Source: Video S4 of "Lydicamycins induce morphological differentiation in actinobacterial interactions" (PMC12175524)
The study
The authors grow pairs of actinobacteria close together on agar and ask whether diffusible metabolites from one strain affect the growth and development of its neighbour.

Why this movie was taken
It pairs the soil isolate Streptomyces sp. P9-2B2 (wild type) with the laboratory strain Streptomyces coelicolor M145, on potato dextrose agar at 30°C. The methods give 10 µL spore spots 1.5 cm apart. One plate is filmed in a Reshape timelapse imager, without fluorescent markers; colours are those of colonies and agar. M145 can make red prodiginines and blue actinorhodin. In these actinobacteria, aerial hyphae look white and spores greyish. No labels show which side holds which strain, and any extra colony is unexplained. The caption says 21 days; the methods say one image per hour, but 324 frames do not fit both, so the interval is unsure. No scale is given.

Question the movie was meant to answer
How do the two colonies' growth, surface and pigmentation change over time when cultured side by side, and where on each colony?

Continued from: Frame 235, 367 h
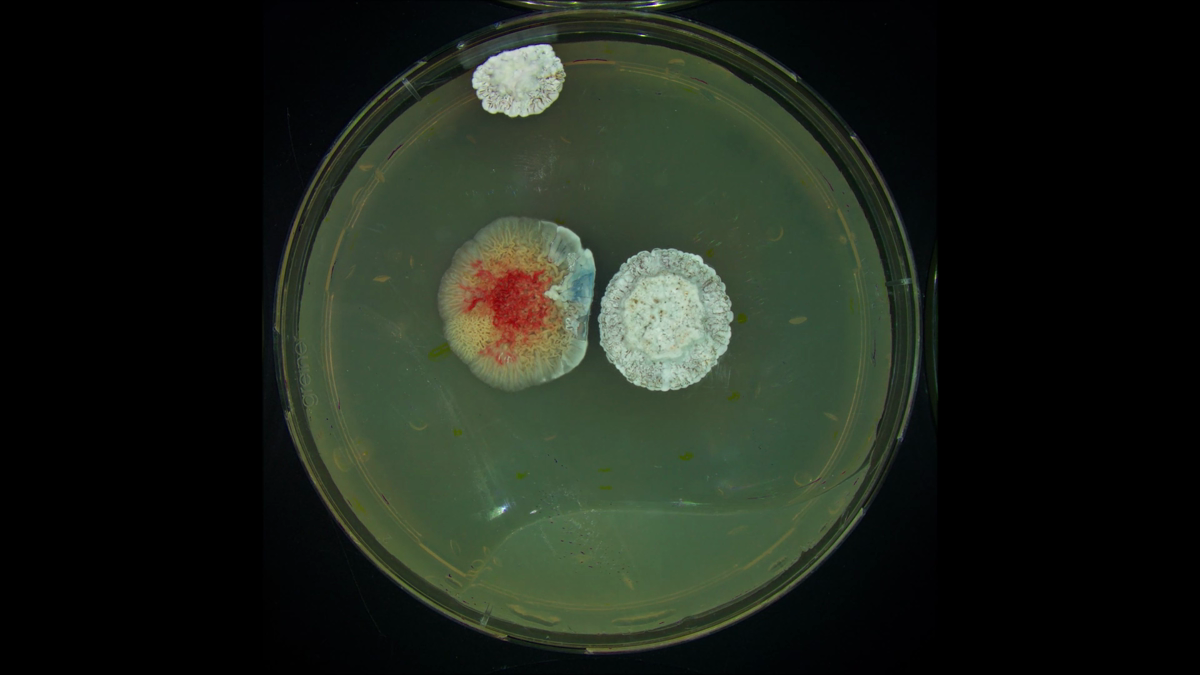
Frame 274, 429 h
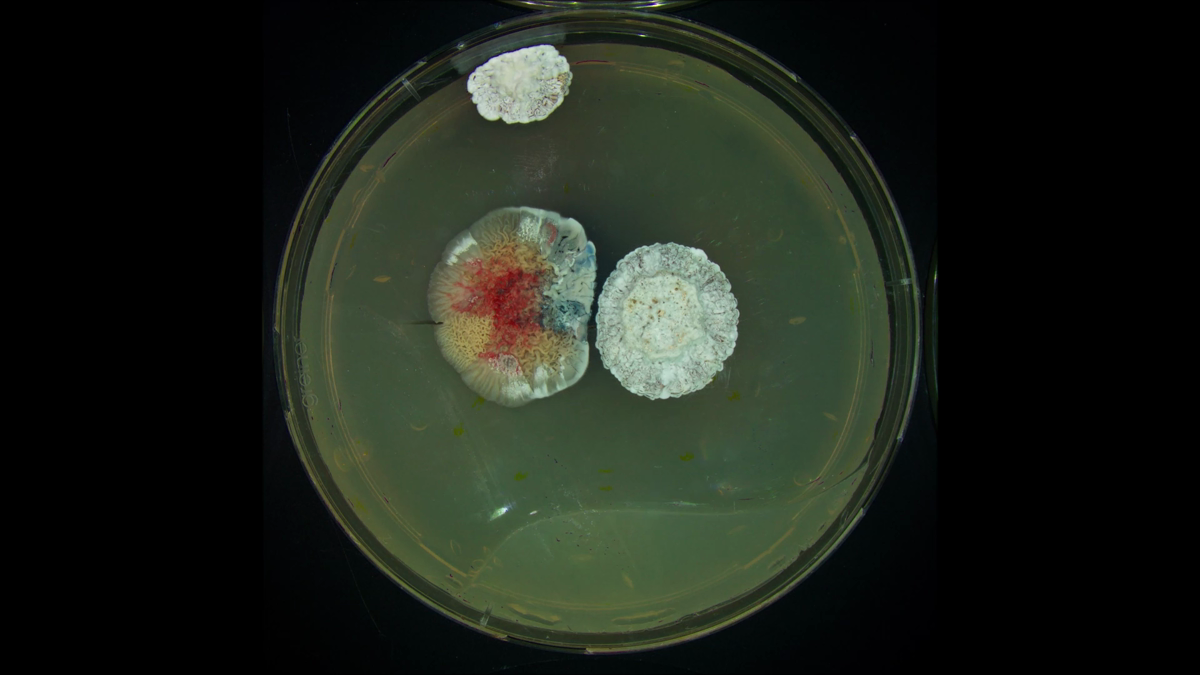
The probable M145 is now making blue pigment in its older mycelium, inside the original facing-edge wedge, and releasing it. A dark blue-green patch appears deeper in the crescent by 388 h and intensifies, while much of the first wedge pales, perhaps under new aerial growth or through pigment loss. Agar beside one end of the facing margin turns bluish from about 375 h, so pigment is probably secreted. Between 418 and 429 h, a blue-black tint spreads into the neighbouring yellow ridges and red core. Its spread from the facing side fits induced actinorhodin, probably with rising pH, and argues against a single mutant sector. A hairline crosses the agar gap from about 400 h, with bluer agar on one side of it, and a crack opens in line with it at the far margin from about 424 h. Splitting agar may therefore already limit diffusion or contribute to the sudden darkening.

Whitening spreads beyond the facing side: the flecks on a red branch grow into a patch, and from about 395 h others arise at more margins, including away from the neighbour. Ageing, starvation or a farther-diffusing signal could now be involved.

M145's facing edge remains nearly stalled. The white colony's facing edge now clearly lags its outer edge too, suggesting mutual restraint or shared nutrient depletion across the hairline gap.

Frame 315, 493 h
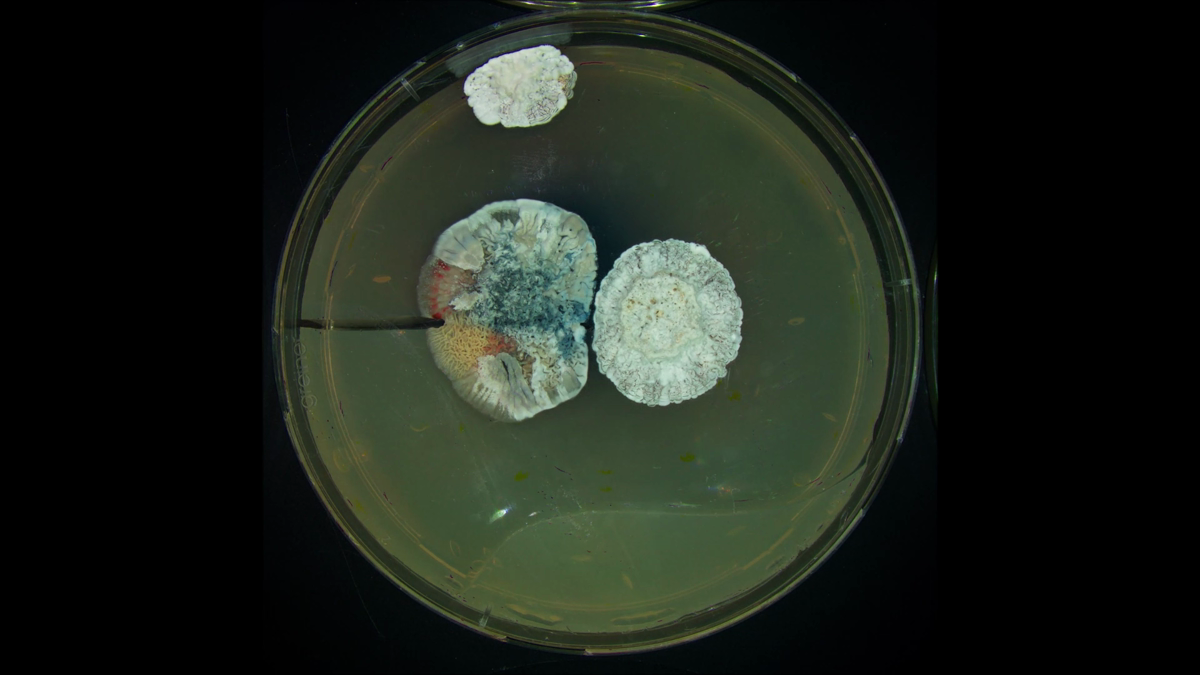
The probable M145 is turning its red founding core blue, starting from the side facing its neighbour. Blue-black crosses most of the core between about 437 and 462 h, leaving red mainly in far-side and lower patches. Since the change sweeps through existing mycelium, new actinorhodin probably masks the prodiginines, or rising pH turns red actinorhodin blue. The bluish agar beside the facing margin deepens and spreads outward, supporting secreted pigment.

The far-margin line is now clearly split agar, reaching toward the plate edge by about 454 h, and from about 435 h a dark notch opens in line with it at M145's facing margin. The split therefore probably runs beneath the whole colony. Through 462 h the blue core ends sharply along that line, with red and yellow beyond, and blue then creeps only slowly across it; agar in the gap beyond the line stays less blue until after about 480 h. The split thus probably slows diffusion of the pigment or its inducer.

Pale aerial-looking growth covers many yellow ridges and mottles the blue core, and far-margin patches enlarge, so development now involves most of the colony. The yellow sector below the crack persists.

M145's facing edge stays stalled. The white colony now slows on its outer side too, so its facing and outer edges creep forward about equally.

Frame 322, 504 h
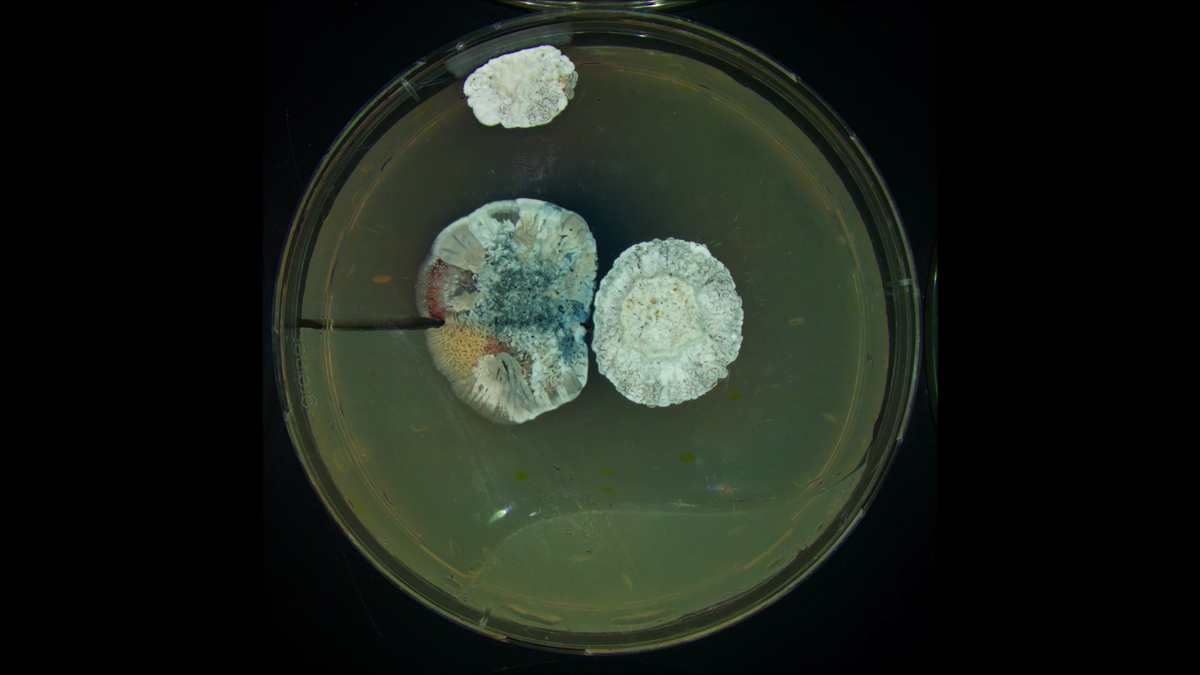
The probable M145 is carrying its late development into the last far-side mycelium that had lagged. Beside the remaining red branch, brown-pink growth darkens to purple-brown from about 499 h and the red turns a deeper crimson, probably because new actinorhodin overlays prodiginines. The lower red remnant shrinks as pale growth and darkening encroach. The pale patch below the yellow sector spreads outward along furrows, while the upper far-side patch turns greyer, possibly through early sporulation or pigment showing through. The yellow sector still has neither coat nor blue, so ageing alone does not convert all mycelium; the split beneath may partly shield it, although blue keeps creeping across the line nearer the neighbour and the agar beyond it is now darkening too.

M145's far edges creep outward while its facing edge stays put, and the white colony barely grows, leaving the hairline gap uncrossed. Whitening and blue pigment thus began beside the neighbour and later spread across most of the colony. That fits diffusible induction, and facing-side whitening of M1146 beside the same isolate supports a repeatable effect, but without M145 grown alone, nutrient depletion and cracked agar remain alternatives.

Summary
Streptomyces colonies extend by hyphal tip growth, then raise aerial hyphae and make antibiotics as mycelium crowds and nutrients fall. The strains followed this programme on different schedules. The white colony, very probably P9-2B2, was coated by 42 h and thereafter mainly widened, browned the agar around it, and gained a folded, speckled rim by 239 h. The other, probably M145, stayed uncoated, yellowed from about 75 h and from 93 h reddened in its founding mycelium, fitting prodiginines, with no bias toward its neighbour.

A directed change followed. By 207–239 h a pale crescent formed and bulged outward on M145's facing edge; from 270 h it spread into older mycelium while that edge slowed, nearly stopping by about 320 h. Blue pigment, probably actinorhodin, appeared there at about 306–319 h, tinted nearby agar from about 375 h and swept the red core at 425–462 h. White flecks arose elsewhere from about 360 h, and pale growth covered most of the colony by 504 h. One yellow sector beyond split agar remained unconverted.

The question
The movie answers the descriptive question clearly, but the cause only partly. The colonies grow about evenly in all directions through 174 h. M145 then whitens and bulges first (239 h), slows (303 h) and turns blue (367 h) on its facing side; by 504 h whitening and blue cover most of it. The white colony keeps its coat and speckles all round, with no directed change in surface or pigment, but from about 303 to 429 h its facing edge advances only about 60% as far as its outer edge. The study's other films help: P9-2B2 alone also whitens early, splits and browns its agar, so these need no neighbour, and the pigment-pathway mutant M1146 also whitens first toward P9-2B2, so the facing-side response is repeatable and does not need those pigments. The pattern fits diffusible induction, but nutrient depletion could also produce it. No film shows M145 alone, this pairing is a single plate, and strain identities are inferred.

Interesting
The agar split seems to run right beneath M145. Blue stops sharply along it through about 462 h, then creeps across, and the yellow sector beyond stays uncoated and without blue to 504 h. The split probably slows a diffusing pigment or signal, or alters drying; confidence is moderate for the pigment and low for the sector, because pale growth occurs elsewhere beyond the split. Cutting agar deliberately, with and without a neighbour, would test this.

Red mycelium turns blue from the facing side between about 425 and 462 h. New actinorhodin could mask prodiginines, or rising pH could turn red actinorhodin blue. The colour sweep is certain, its chemistry is not; pH mapping, pigment extraction and M145 mutants lacking either pathway would separate these.

Facing-edge whitening precedes blue by about 70–100 h, so the neighbour may trigger development and pigment separately, or blue may follow ageing of the whitened mycelium. I am fairly confident of the order, but not of the mechanism; the wedge's sharp borders and early bulge also leave a genetic sector possible, though M1146's similar response makes it less likely. Replicates, M145 alone, spent-agar extracts, promoter reporters and restreaking the wedge would help.

